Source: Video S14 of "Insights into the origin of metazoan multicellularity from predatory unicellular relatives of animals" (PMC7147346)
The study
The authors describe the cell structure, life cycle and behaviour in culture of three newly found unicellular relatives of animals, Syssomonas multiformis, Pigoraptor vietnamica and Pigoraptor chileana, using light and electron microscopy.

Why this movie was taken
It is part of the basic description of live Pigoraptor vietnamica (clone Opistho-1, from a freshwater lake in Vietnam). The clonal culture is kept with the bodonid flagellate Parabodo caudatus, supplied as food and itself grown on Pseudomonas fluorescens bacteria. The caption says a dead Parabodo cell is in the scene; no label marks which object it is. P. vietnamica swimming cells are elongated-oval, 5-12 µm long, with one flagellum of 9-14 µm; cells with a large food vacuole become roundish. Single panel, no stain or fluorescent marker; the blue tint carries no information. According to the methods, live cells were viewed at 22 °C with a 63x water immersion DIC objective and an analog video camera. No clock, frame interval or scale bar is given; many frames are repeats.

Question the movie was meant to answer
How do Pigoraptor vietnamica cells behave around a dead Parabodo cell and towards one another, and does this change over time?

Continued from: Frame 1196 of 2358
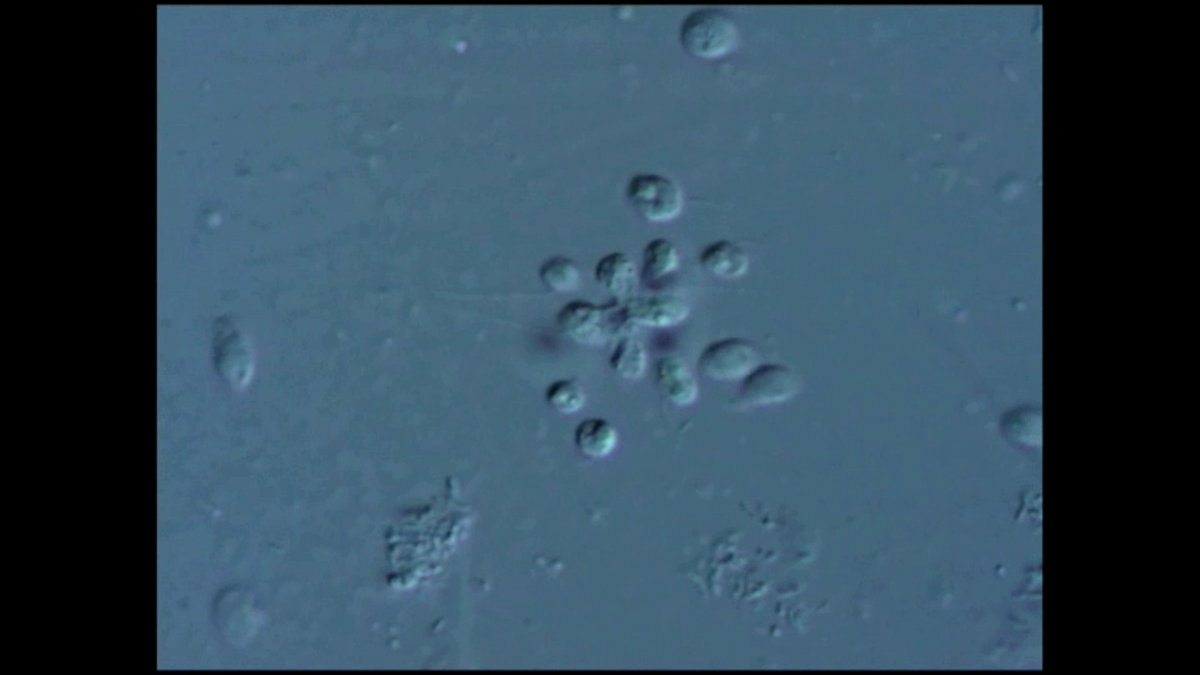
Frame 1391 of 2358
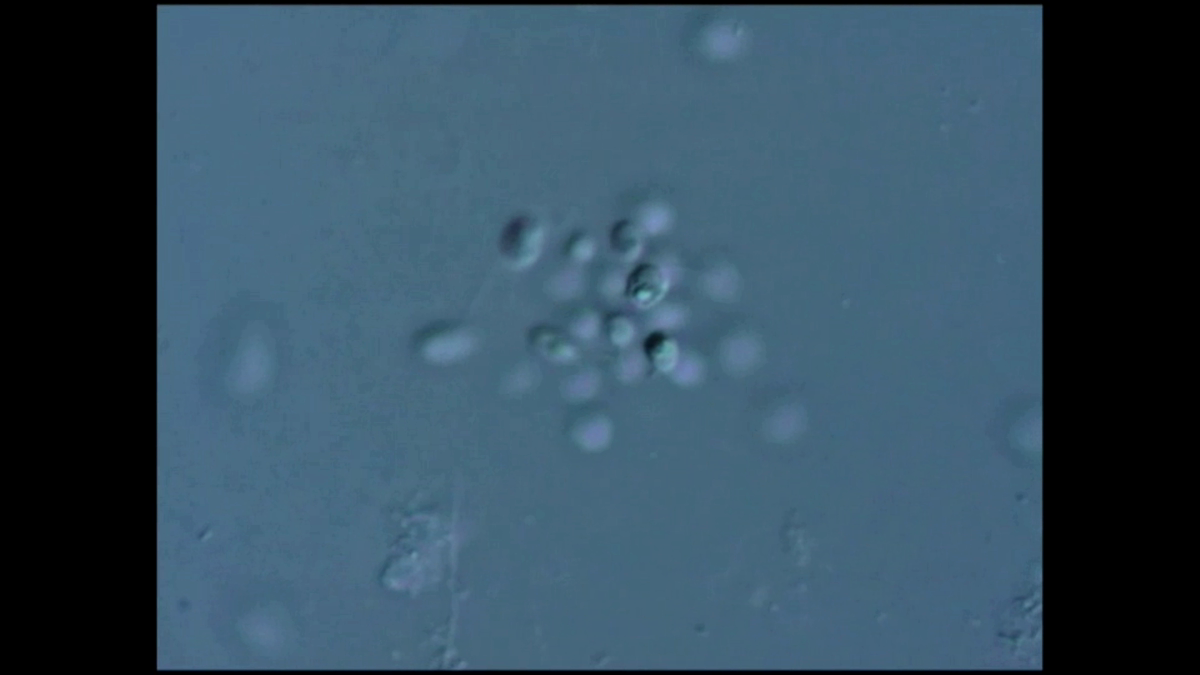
The dead Parabodo now sits within a three-dimensional cluster of Pigoraptor. As the focal plane leaves the layer of the attached cells, a second tier sharpens, with two granular cells directly over the inner group and an oval to one side. They lie where dark, defocused smudges persisted earlier, so these cells were probably already held there rather than newly arrived. A body also sharpens over the carcass, but could be a cell on top or part of the carcass itself.

The first tier remains as blurred bodies in nearly the same places, so it has not dispersed. Recruitment continues: an oval appears beside the lower edge, shifts inward and stays, and another appears farther out late, though refocusing could have revealed it.

In the neighbouring pair, the extended partner swings away, its thin process trailing toward the group, and stays apart, so their earlier contact was temporary and not fusion. Stacking probably reflects attraction plus adhesion once lateral places fill, but adhesion is not directly shown.

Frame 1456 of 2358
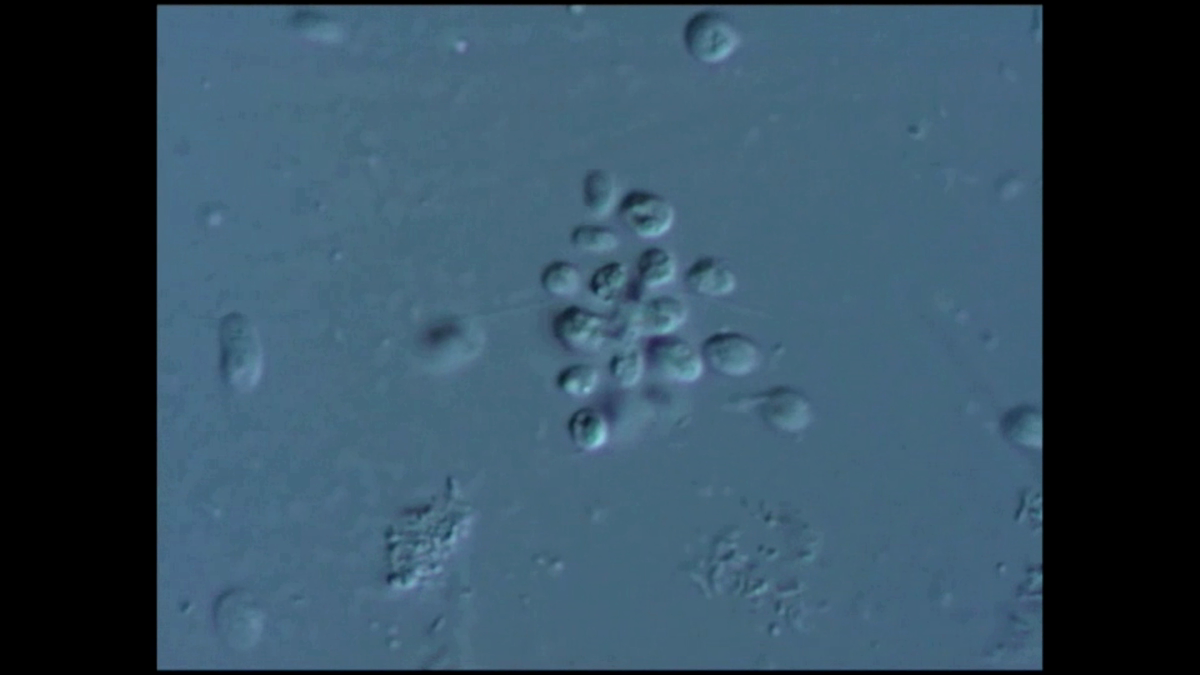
The Pigoraptor cells at the dead Parabodo have stayed in place and now form a wider rosette. As focus returns to the first tier, about six cells encircle the carcass, against four earlier, with others just outside. The cell on the far side from the neighbouring pair narrows into a neck that reaches the centre, and faint lines, probably flagella, run outward from the group. This is the clearest evidence yet of several cells feeding jointly by one end, though no contents are seen moving. The carcass now looks like a small, irregular remnant between them, which suggests consumption, but cells above it blur its outline.

Dark smudges remain where the second-tier cells lay, so that layer probably persists. Two small ovals shift and turn beside the large granular cell at the upper edge without settling, while a blurred body moves in below the core. Nearby searching and local attraction therefore continue. The extended partner of the neighbouring pair stays apart, and the cells keep separate outlines, with no visible fusion.

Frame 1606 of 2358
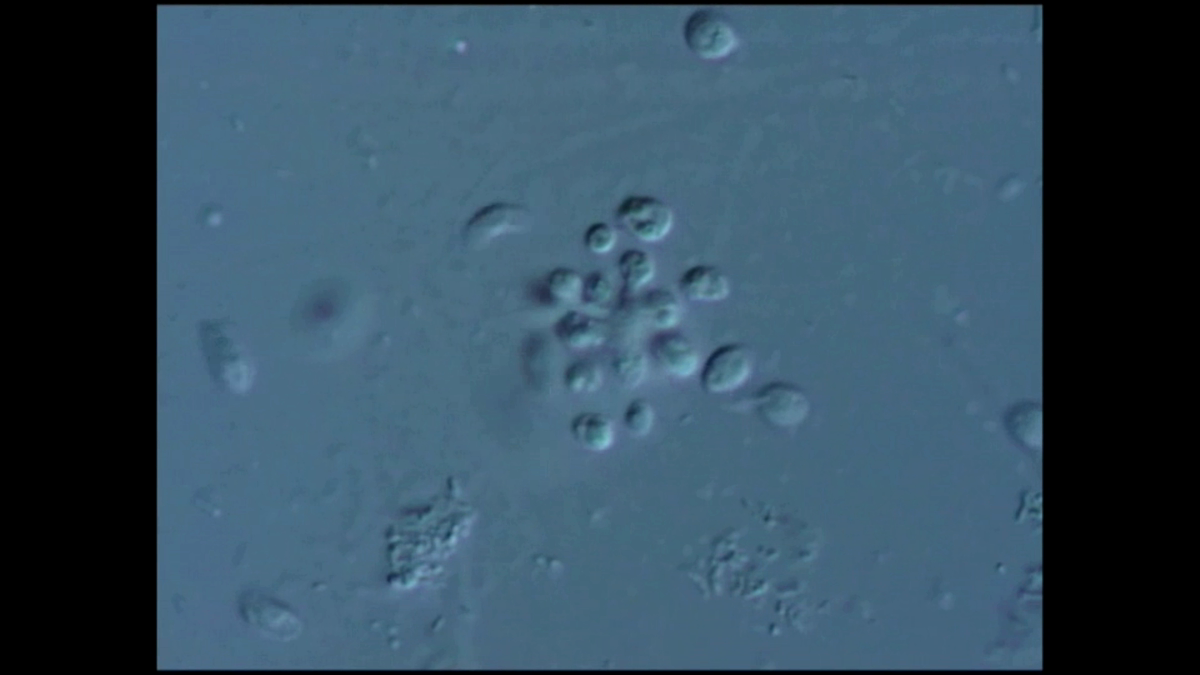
The Pigoraptor group has reached a near-steady state: the feeding core is held, while cells at its margin are exchanged about as fast as they arrive. The inner cells keep their places around the carcass remnant, and a long, thin line, probably a flagellum, still runs outward from the side away from the neighbouring pair.

Along that same side, ovals repeatedly come within about a body length, blur and shift or disappear, so most newcomers search there without settling. At the upper edge, one of the two small ovals is gone from its place, while a small, round profile, possibly the other seen end-on, stays beside the large granular cell. Below the core, a previously blurred body sharpens into a small oval, perhaps one already held in another layer. One defocused cell drifts steadily away, so attraction is not universal.

Crowding probably limits access while leaking solutes still draw cells in. The softer focus at the core prevents judging further consumption, and no fusion is visible.

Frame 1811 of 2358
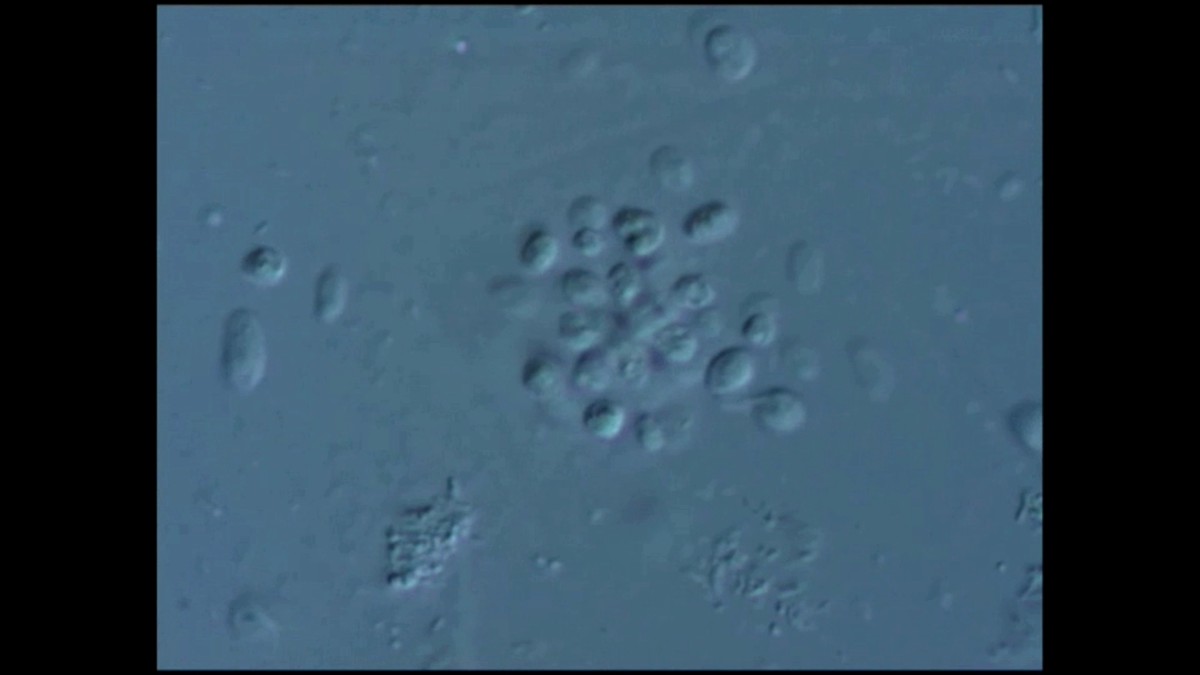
The Pigoraptor gathering is growing slowly again. On the side away from the neighbouring pair, an oval moves in early and stays about a body length from the core, turning between oval and round profiles. A blurred body below it sharpens into a round cell and also stays, though it may already have been there in another layer. A third oval comes in later but blurs and shifts without clearly settling.

Near the end, two swimmers come in quickly past the neighbouring pair. One swings round toward the large granular cell at the upper edge, the other stops about a body length from the rocking member of the pair. Leaking solutes probably still draw cells in, perhaps helped by cues from the feeders. The many pale, see-through ovals that follow are not arrivals: the picture has begun to cross-fade into a later clip, so they belong to another moment.

Until then the inner cells keep their places. A pale band between them could be a feeding neck or stretched carcass remnant. Below the core, a small two-lobed profile could be two overlapping cells, so I would not call it division or fusion.

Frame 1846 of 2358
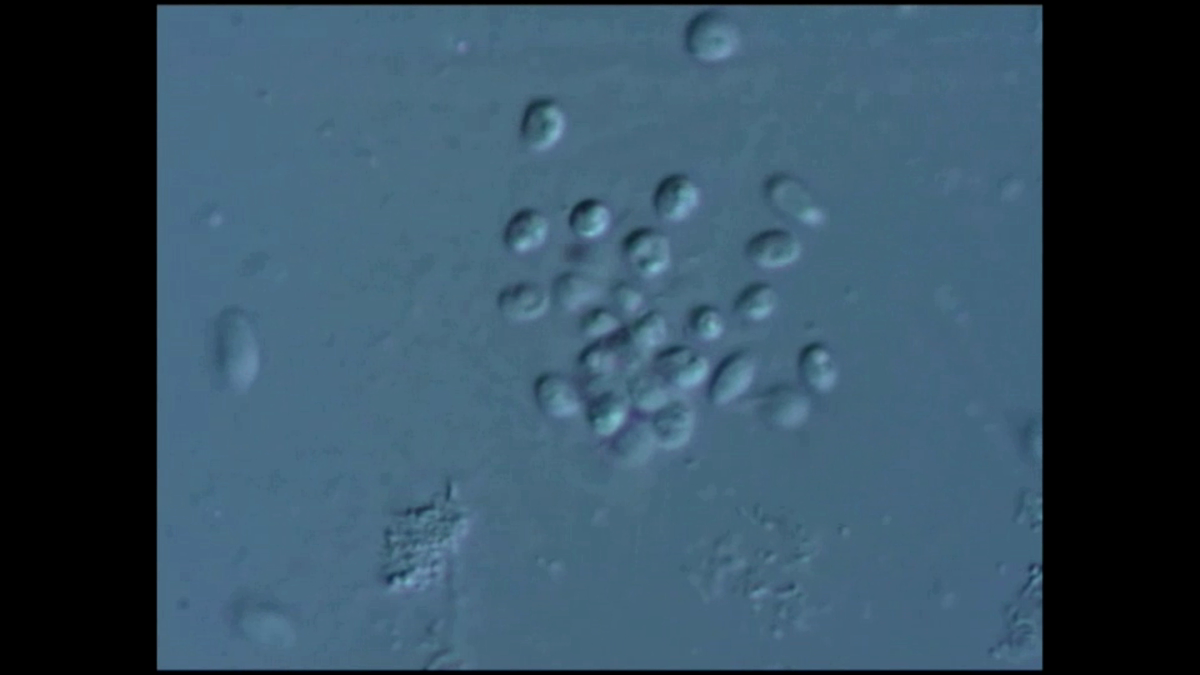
The Pigoraptor group is larger here, but its growth is not shown: the picture is cross-fading into a later clip of the same cells, after a gap of unstated length. Pale or doubled outlines mix two moments, so their appearing and fading is neither arrival nor departure. Compared across the gap, outlines in and around the group rise from about 19 to about 25. Most of the additions form a loose outer ring, along the upper edge and toward the neighbouring pair, rather than joining the core.

Clear gaps between these outer cells argue against adhesion as the main force holding them. Leaking solutes, or cues from the feeders, probably keep them nearby. In the later clip a dark, defocused body appears over the near side of the core and is gone within a few frames, so visiting is still reversible.

The large granular cell and the neighbouring pair can be recognised on both sides of the gap. The inner cells remain packed, but cannot be matched one to one, so some may have been exchanged. One member of the pair now looks spindle-shaped, probably by tilting. The carcass remnant cannot be distinguished, so its consumption is likely but unproven, and no fusion is visible.

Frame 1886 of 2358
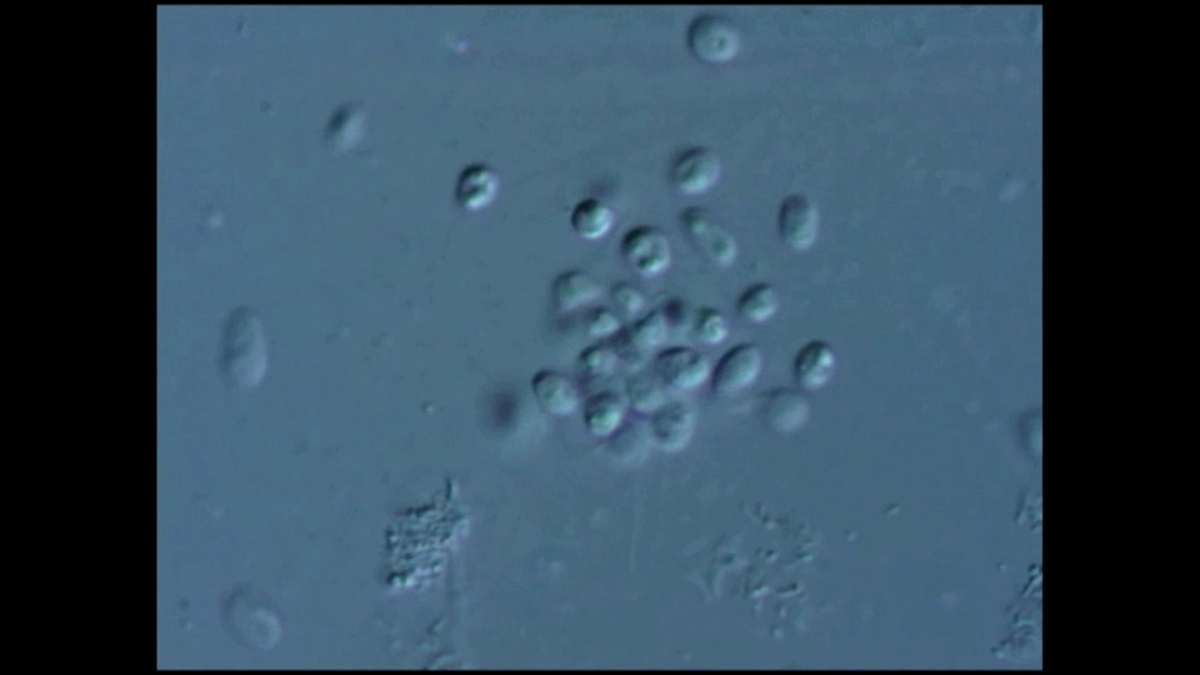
The *Pigoraptor* aggregate is keeping its fixed core while its outer ring turns over quickly, with cells coming and going in opposite directions at once. Toward the neighbouring pair, a strongly defocused body comes in from beyond the pair, crosses over a ring cell, and stays at the edge of the core. One ring oval also moves in beside the large granular cell and remains there. Both fit local attraction, and the first shows that newcomers can reach the core from another depth when places in the focal plane are taken.

On the far side, an oval travels in almost to the inner cells, then is lost from focus. The dark blur that appears outside the core may be the same cell. One round cell retreats over a body length and a smaller oval swims well away, so occupying the ring is reversible and probably not adhesive.

The inner cells hold their places, and a faint line, probably a flagellum, trails below them. The spindle-shaped pair member broadens again, supporting tilt. Neither fusion nor further loss of the carcass can be seen.

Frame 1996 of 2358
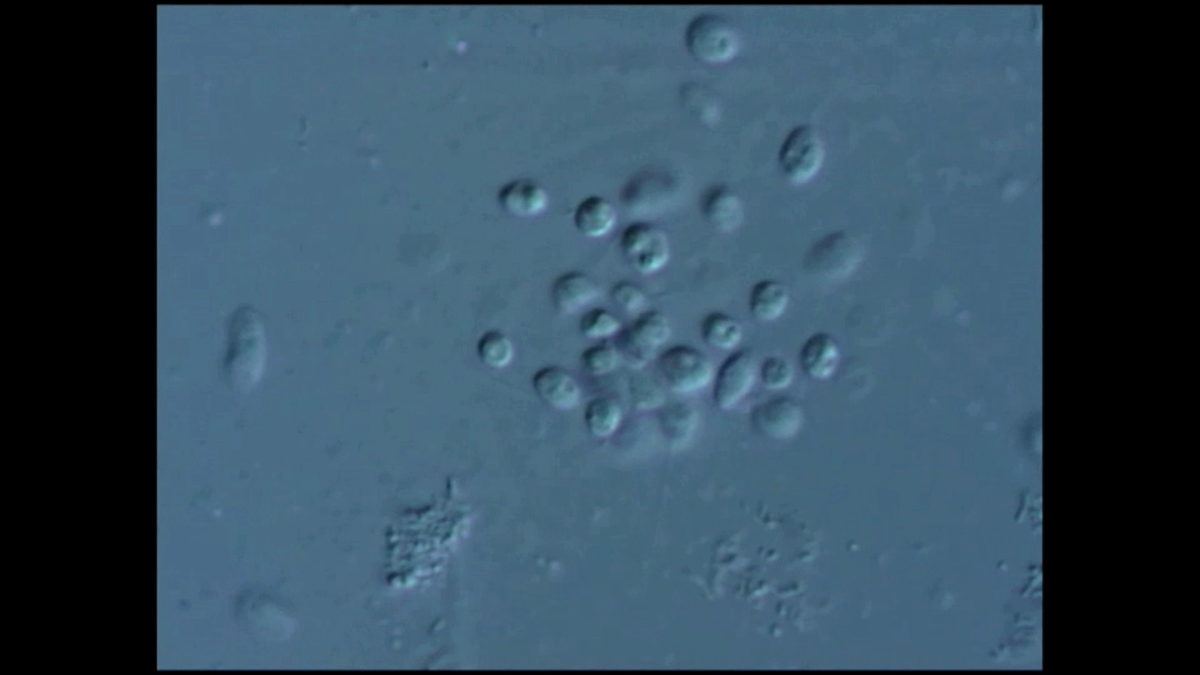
The *Pigoraptor* core stays anchored while the cells around it exchange places, so being held still depends on where a cell sits. The inner cells barely shift, whereas ovals above the large granular cell come and go within a few dozen frames. One outer cell on that side moves inward by about a body length and remains.

The defocused body I said stayed at the edge of the core did not: it shifts outward over a ring cell and is gone. On the far side, a blurred body beside the core sharpens into an oval and edges outward. A round cell then sits farther out and stays, perhaps the same one.

Between the neighbouring pair, a dark blur sharpens into a small round cell that settles, so it probably arrived from another depth. Its size could reflect an end-on view.

This fits attachment in the core and reversible searching around it, probably guided by solutes from the carcass or feeders. The carcass itself cannot be made out, and no fusion is visible.

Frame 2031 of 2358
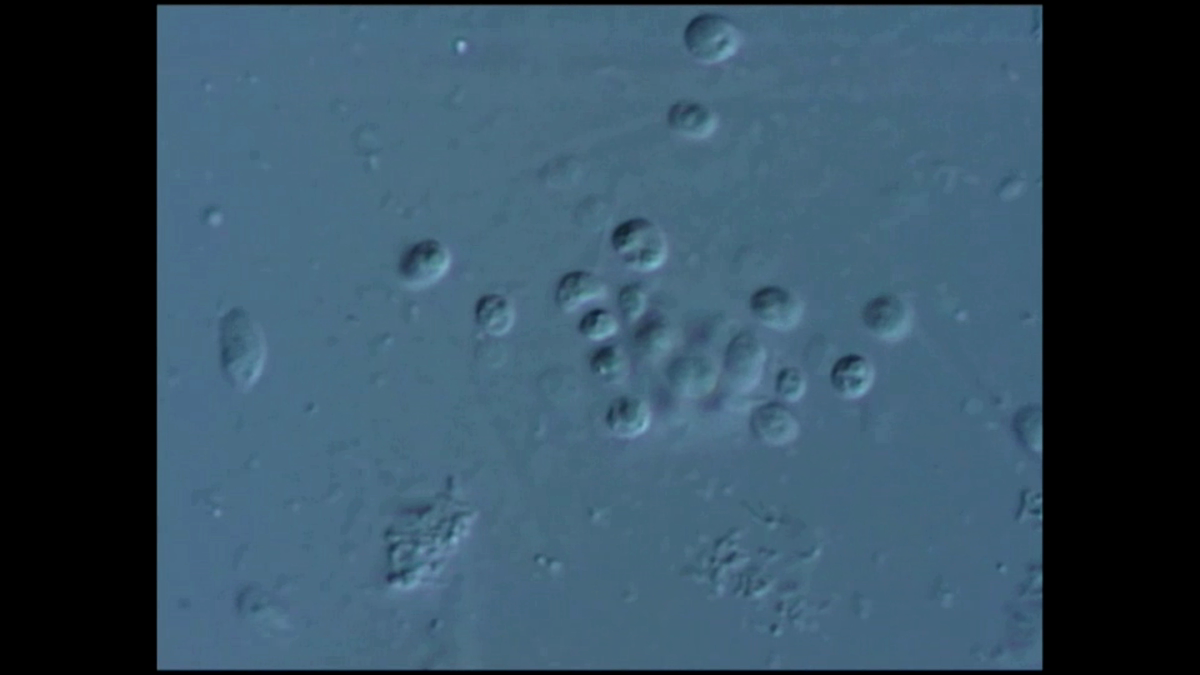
The Pigoraptor gathering has thinned across another gap in time, while part of its core has not moved. The picture is cross-fading into a later clip, so ring cells that pale in place and others that strengthen beside them are cells from two moments, not cells changing depth. Departures and arrivals inside the change therefore cannot be followed.

Compared across the gap, about 25 outlines become about 17, with a few dark blurs over the core. The inner cells on the side away from the neighbouring pair reappear in almost exactly their old places, as do the large granular cell and the spindle-shaped cell. Holding position over an unrecorded interval is good evidence that they are attached. The outer ring is different: most upper cells are no longer where they were, and others sit farther out on both sides. This fits exchange around a fixed core, probably under lingering chemical cues.

The later clip is focused somewhat nearer the glass, since the pair's rounded member is sharper in it, so part of the fall in number could be cells left in higher layers. The carcass cannot be distinguished, and no fusion is visible.

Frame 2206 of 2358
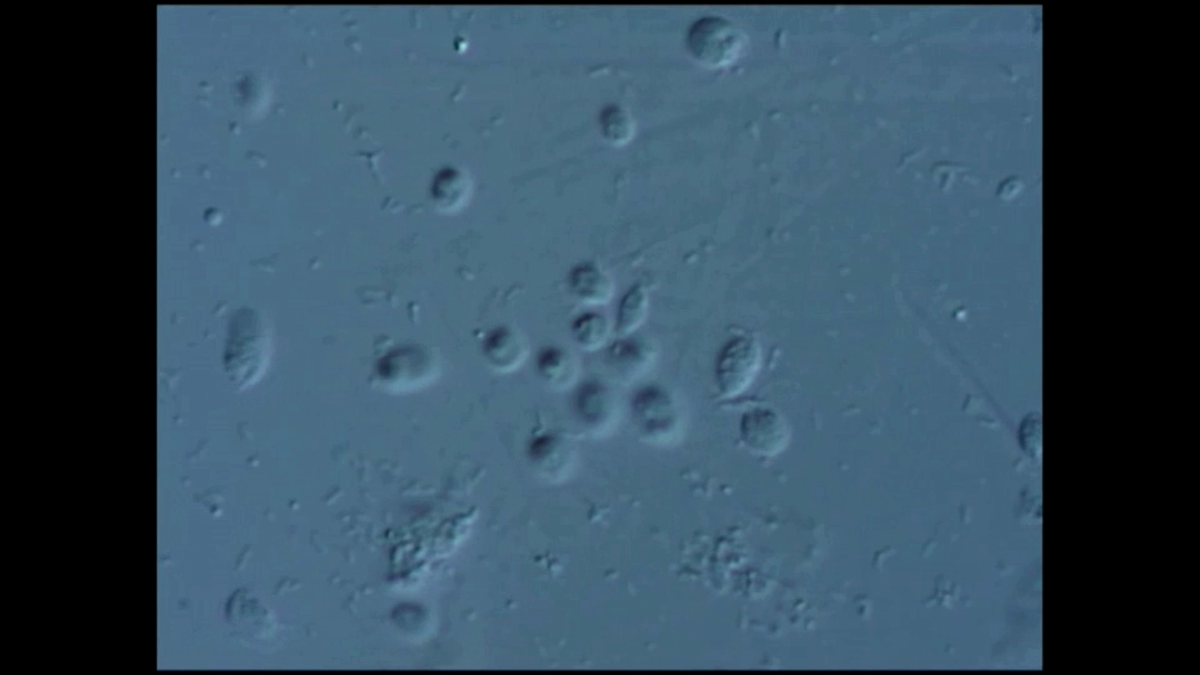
Pigoraptor visitors are patrolling the margin of the group rather than settling in it. Two ovals beyond the neighbouring pair move in toward the core one after the other. The first touches the flank of the large granular cell, rounds it, and sweeps along the far side close past the inner cells before swimming off. The second blurs as it crosses onto the edge of the core, and a dark body stays there. The first path shows that a cell can come close to the feeders and still leave, which fits searching under chemical cues rather than adhesion.

The pair's spindle-shaped cell swings through roughly a right angle, broadens and swings back without leaving, so it is probably tethered, perhaps by its flagellum. The large granular cell sends out fine, straight lines, either flagella or thin filopodia.

The picture then cross-fades into a later clip, so the fading of the granular cell and several outer cells is not seen as behaviour. In the new clip the large granular cell is gone from its place, and about 13 outlines remain. Bacteria, probably on the glass, are sharper, and the pair and a tapered inner cell are sharp with them. The loss could therefore be departure or cells left in higher layers. No carcass is distinguishable, and no fusion is visible.

